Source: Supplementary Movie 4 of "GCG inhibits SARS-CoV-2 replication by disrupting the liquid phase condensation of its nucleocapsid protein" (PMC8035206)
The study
The authors examine how the N protein of SARS-CoV-2, an RNA-binding protein involved in packaging the viral genome, behaves when it meets RNA, using purified protein, cultured human cells and infected cells.

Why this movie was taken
It follows N protein and viral RNA together in living cells. H1299 cells (a human lung cancer line) carry a doxycycline-inducible N protein fused to the green fluorescent protein mEGFP, and are transfected with 1 µg/ml of viral RNA (the 3' untranslated region of the genome) labelled with the dye Cy5. Green is N-mEGFP; red is taken to be the Cy5-labelled RNA, and yellow is where the two signals overlap. One merged panel. The clock at top right (h:min:s) runs from 0 to about 1 h 50 min over 23 frames, so about 5 min apart if evenly spaced. How clock zero relates to the moment of transfection is not stated. No scale bar is visible in the frames checked.

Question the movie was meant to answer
How are N protein and the added viral RNA distributed in the cells over time, and how do the two signals relate to each other?

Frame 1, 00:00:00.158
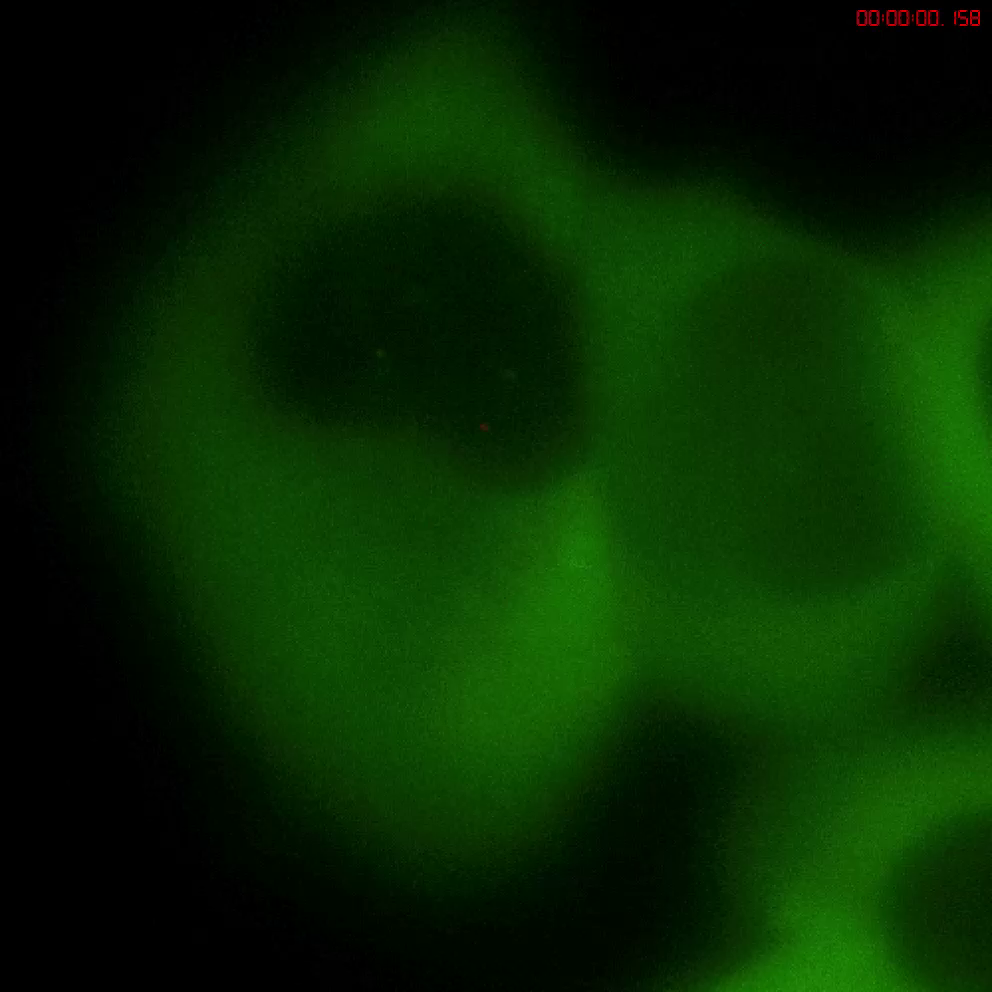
These H1299 cells have switched on N-mEGFP, and the protein is spread smoothly through their cytoplasm without visible assemblies. N has two folded domains, one that binds RNA and one that dimerises and also contacts RNA, joined and flanked by flexible, positively charged segments. One N dimer can therefore hold several RNA sites, and one long RNA can hold many N molecules. During infection this multivalent binding helps package the roughly 30 kb genome. In other work, purified N mixed with RNA can separate into dense droplets.

The nuclei stand out as areas of low N signal, most clearly in the large cell. Tagged N, especially as a dimer, is probably too big to diffuse readily through nuclear pores. The second nucleus looks less empty, perhaps because out-of-focus cytoplasm overlaps it. Neighbouring cells also differ in brightness, which may reflect expression level or thickness.

The Cy5 viral RNA is almost absent: one tiny speck lies over the large cell's nuclear region, with two faint N-mEGFP specks nearby, too little to interpret. So N stays dispersed at this expression level despite abundant host RNA, although clusters below the resolution limit could be missed. The experiment asks whether arriving viral 3' UTR RNA gathers N around it.

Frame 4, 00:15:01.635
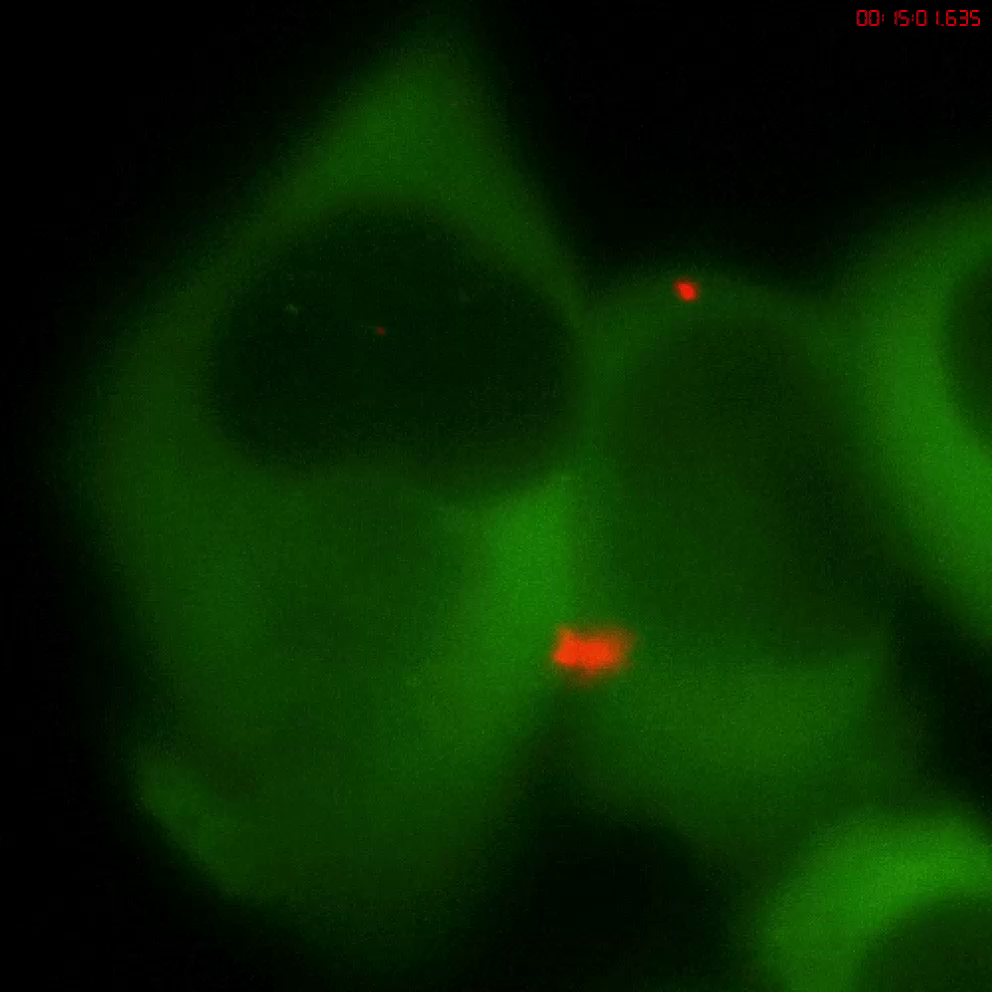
Viral RNA has now reached the cells, but N-mEGFP has not visibly gathered around it. The Cy5 RNA arrives as a large, irregular clump, first at the free margin of the large cell, then at its junction with the neighbour. These may be one drifting clump or separate arrivals. A smaller deposit stays at the neighbour's upper margin over the last two time points. This size and abruptness suggest RNA packed with transfection carrier, probably still outside the cells or held in membrane. There, lipid would keep it from cytosolic N, so the absence of recruitment does not yet test binding.

The junctional clump is now dimmer and blurred, perhaps from defocus or partial dispersal. Its slight N overlap is no more than surrounding cytoplasm could contribute.

The large cell shifts and reshapes its lower margin, while N stays diffuse and excluded from its nucleus. The tiny RNA and N specks persist but slide together across the nucleus by about a third of its width, while the nucleus itself barely moves. They therefore probably lie in thin cytoplasm or on the surface over it rather than fixed inside, and they remain separate.

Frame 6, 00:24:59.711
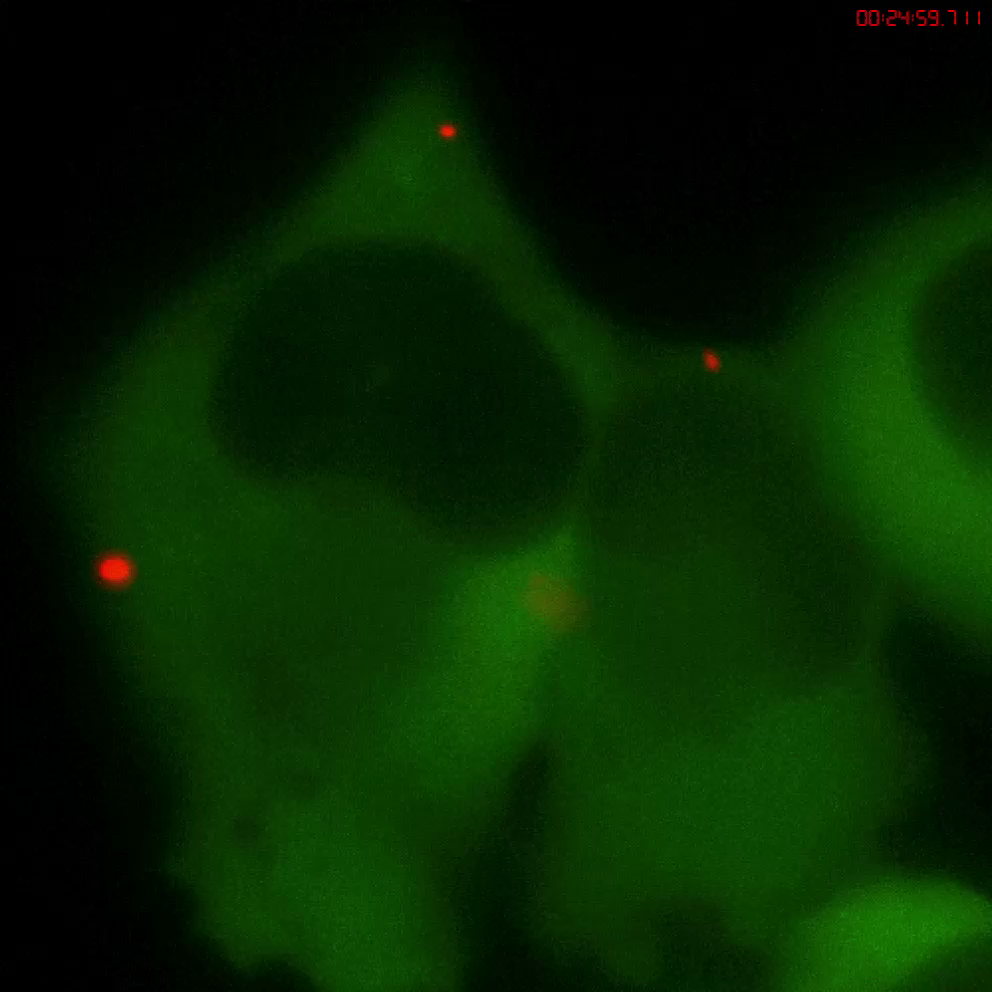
More viral RNA is settling onto the cells, and what has landed now travels with them, but N-mEGFP still does not gather around it. Two compact Cy5 deposits have appeared on the large cell, a bright one at its outer flank and a smaller one near its tapered tip. The neighbour's deposit follows its upper margin as that edge pulls inward, and the junctional clump shifts along with the junction. Both are therefore probably attached to the membrane or held just beneath it, most likely as carrier-RNA complexes awaiting uptake or in endosomes.

The junctional clump faded mostly in the first five minutes, then stayed as a faint blur. No diffuse Cy5 or N focus accompanies this, so defocus explains it better than release, although dilute RNA would be hard to see.

Meanwhile both cells extend irregular lower margins, probably by actin-driven protrusion. Small N-poor spots in the large cell's lower cytoplasm may be vesicles. The RNA speck over its nucleus is no longer visible.

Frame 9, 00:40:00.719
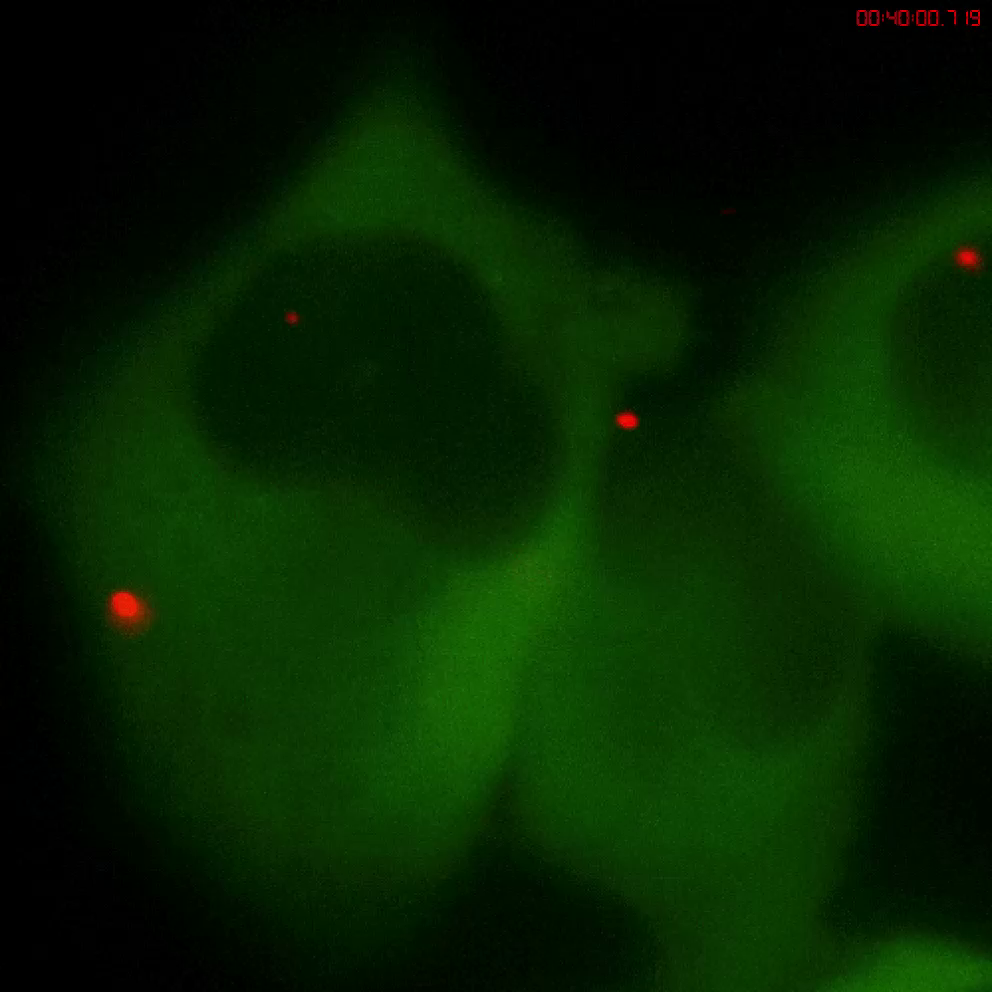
The cells keep N-mEGFP dispersed even as viral RNA deposits persist and new ones appear, so most of the RNA is probably still wrapped in carrier or enclosed in endosomes. The brightest Cy5 deposit stays compact in the large cell's outer flank without an N shell. The tapered-tip deposit first shifts toward the nucleus; a dimmer speck then appears at the nuclear border and finally over the nucleus. Vesicle transport is possible, but so is a different particle, and RNA above the nucleus would look the same as RNA inside it. A new deposit overlies the nuclear border of the cell farther along.

The neighbour's upper edge pulls back while the large cell pushes a lobe into the gap, growing over about ten minutes, probably by actin-driven protrusion. A Cy5 deposit now sits in the notch between them.

Both ragged lower margins and the junctional blur vanished together within five minutes, suggesting a focus shift; focus may also have contributed to the lower protrusions I described earlier.

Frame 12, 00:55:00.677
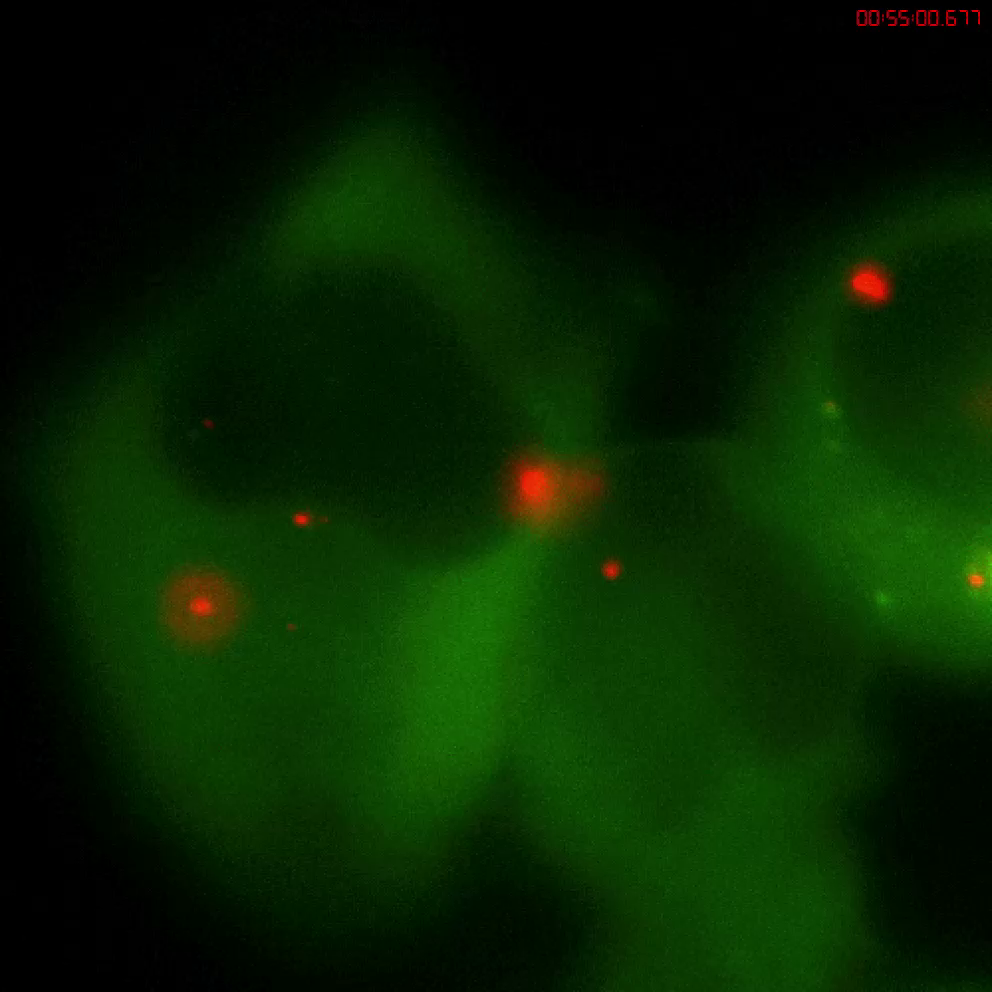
In the far cell, part of the N-mEGFP pool now gathers into local foci, the clearest sign so far that N may be meeting accessible RNA. One focus near the lower margin and a fainter one beside the nucleus show at about 45 minutes, are not evident at 50, and several are seen at 55. The junctional clump brightens, fades and sharpens in the same steps, so focus may hide foci that persist. By 55 minutes the focus beside the nucleus has faint Cy5 overlap and another shows almost no Cy5. A larger N patch beside an RNA deposit lies at the field edge, where the cell is drifting into view, so its time of assembly is unknown. Some RNA may have escaped its carrier or endosome, letting N bind and bridge it. The N-only focus could hold too little Cy5 to detect, or host RNA.

The same cell's largest fully visible deposit still lacks an N shell, so RNA abundance alone does not predict recruitment.

In the large cell, the flank deposit moves toward the nucleus mainly in the first five minutes, possibly by vesicle transport if it is the same particle. Its later broad Cy5 halo is probably out-of-focus light. The lobe is hardly visible after 45 minutes, through withdrawal or a change of focus.

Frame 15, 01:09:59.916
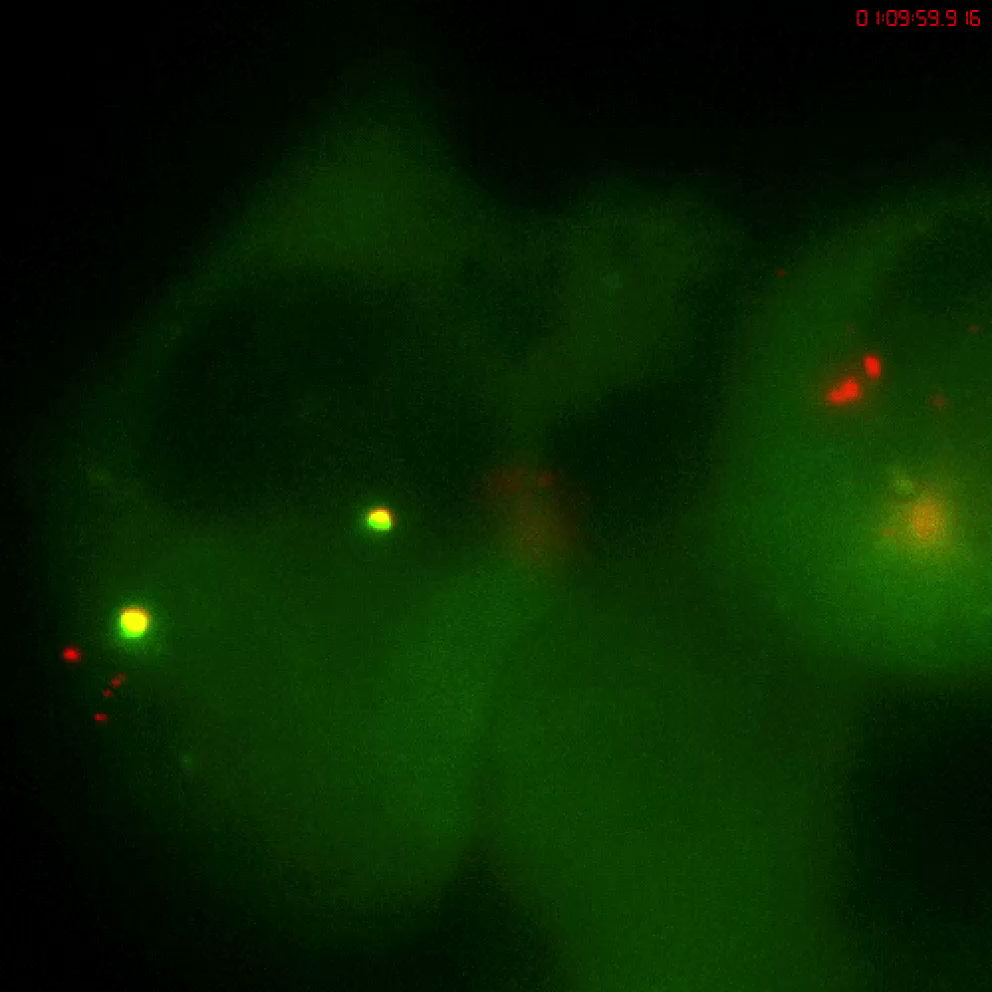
In the large cell, N-mEGFP gathers on viral RNA in an almost switch-like step: within five minutes, bright round N foci appear with Cy5 at the flank and beside the nucleus, near where N-free deposits had been. The flank deposit had stayed N-free through several shifts of focus, so focus alone is unlikely to explain this. Endosomes or carrier complexes probably opened, letting cytosolic N bind, bridge RNAs and condense. The flank deposit's Cy5 halo, which I called out-of-focus light, may instead have been RNA loosening just beforehand.

The large cell's diffuse N dims by roughly 15% in the same step, as recruitment would predict, but a neighbour dims by about 10%, so focus or bleaching could contribute. Both foci persist; the perinuclear one shrinks by 65 minutes, while the flank one moves outward. Small N specks without evident Cy5 trail the flank focus and fade, perhaps N on host RNA or on too little Cy5 to see. Roundness suits a liquid-like condensate but does not prove fluidity.

In the far cell, the N-RNA patch persists, yet the largest N-free Cy5 deposit separates into pieces that remain N-free, as do new particles at the large cell's margin. Accessibility therefore probably controls recruitment, and Cy5 bleed-through cannot explain the overlap.

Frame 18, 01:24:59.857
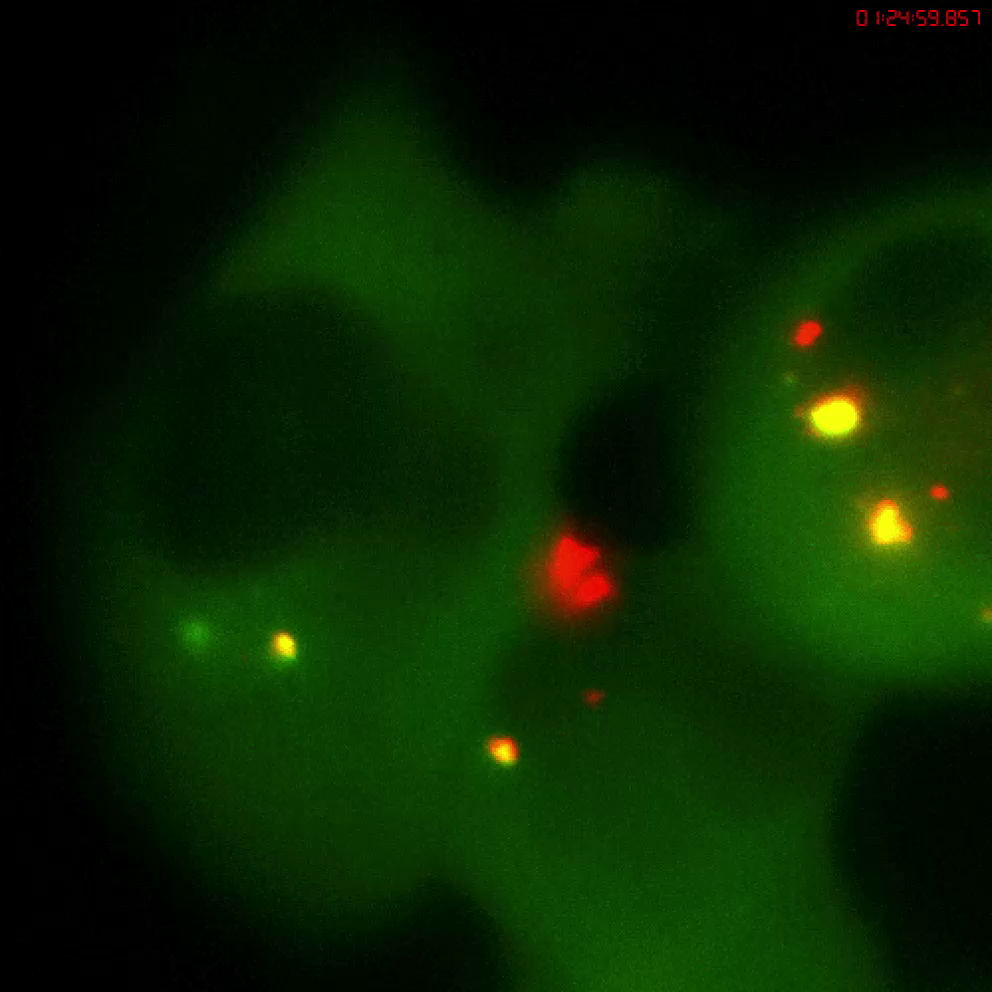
A second N-packed assembly shows in the far cell: its largest N-free RNA deposit is still two rounded pieces at 01:15, and five minutes later a dense N-mEGFP focus occupies that place. Its carrier or endosome may have opened, exposing many N-binding sites at once. However, the older N-RNA patch and the junctional clump sharpen in the same step, so a focal shift could also have revealed an assembly that already held N. An N-poor deposit, blurred at 01:20 and sharp at 01:25, lies beside it, so the two pieces cannot be followed with certainty. The older patch stays lobed; in other work, N condensates with structured viral RNA are also irregular rather than spherical (PMC8553124). A smaller N-RNA focus appears where the large cell meets its lower neighbour.

In the large cell, both foci change place within five minutes without visible fusion; which is which is uncertain, and they may lie at different depths. One ends as a faint, blurred N focus without evident Cy5, so RNA loss, disassembly, bleaching or defocus are all possible.

The junctional clump sharpens into two N-free lobes, supporting defocus and continued enclosure. Diffuse N shows no clear depletion in the far cell and recovers somewhat in the large cell, weakening my earlier link between dimming and recruitment.

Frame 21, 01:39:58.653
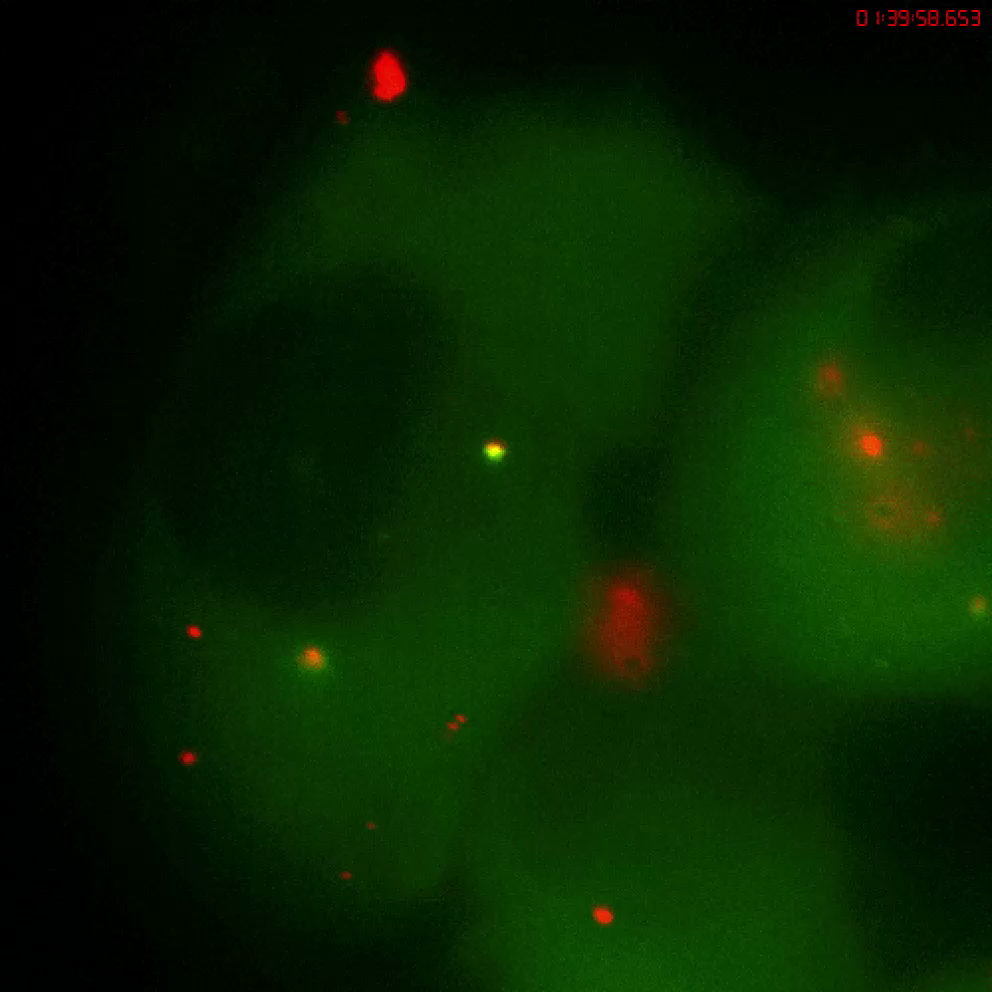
The large cell keeps its N-RNA assemblies mobile, while newly landed RNA still attracts no N. If the fainter focus at 01:30 is the one followed, it travels around the lower edge of the nucleus to the side facing the far cell, possibly by motor-driven transport or cytoplasmic flow. The nucleus meanwhile draws in its lobe on that side, so cell reshaping may carry or make room for the focus; exchange of the two foci cannot be excluded. Both carry Cy5, so the faint N-only focus in my last note was probably defocused rather than stripped of RNA.

In the far cell, the dense N-RNA foci fade to blurred patches, mostly within five minutes. The upper one can be followed into a compact Cy5 spot without an N peak. The junctional clump blurs in the same step while marginal particles sharpen, so a focal change explains this better than dissolution, although some N release remains possible.

A large N-free clump appears just beyond the large cell's upper margin, probably carrier-bound RNA. In the lower neighbour, an N-RNA focus and an N-free particle both move deeper by 01:30. The Cy5 deposit seen there afterwards is probably the N-free particle or a new arrival rather than the focus losing N. The large cell also fills the notch between its upper lobes, probably by actin-driven spreading.

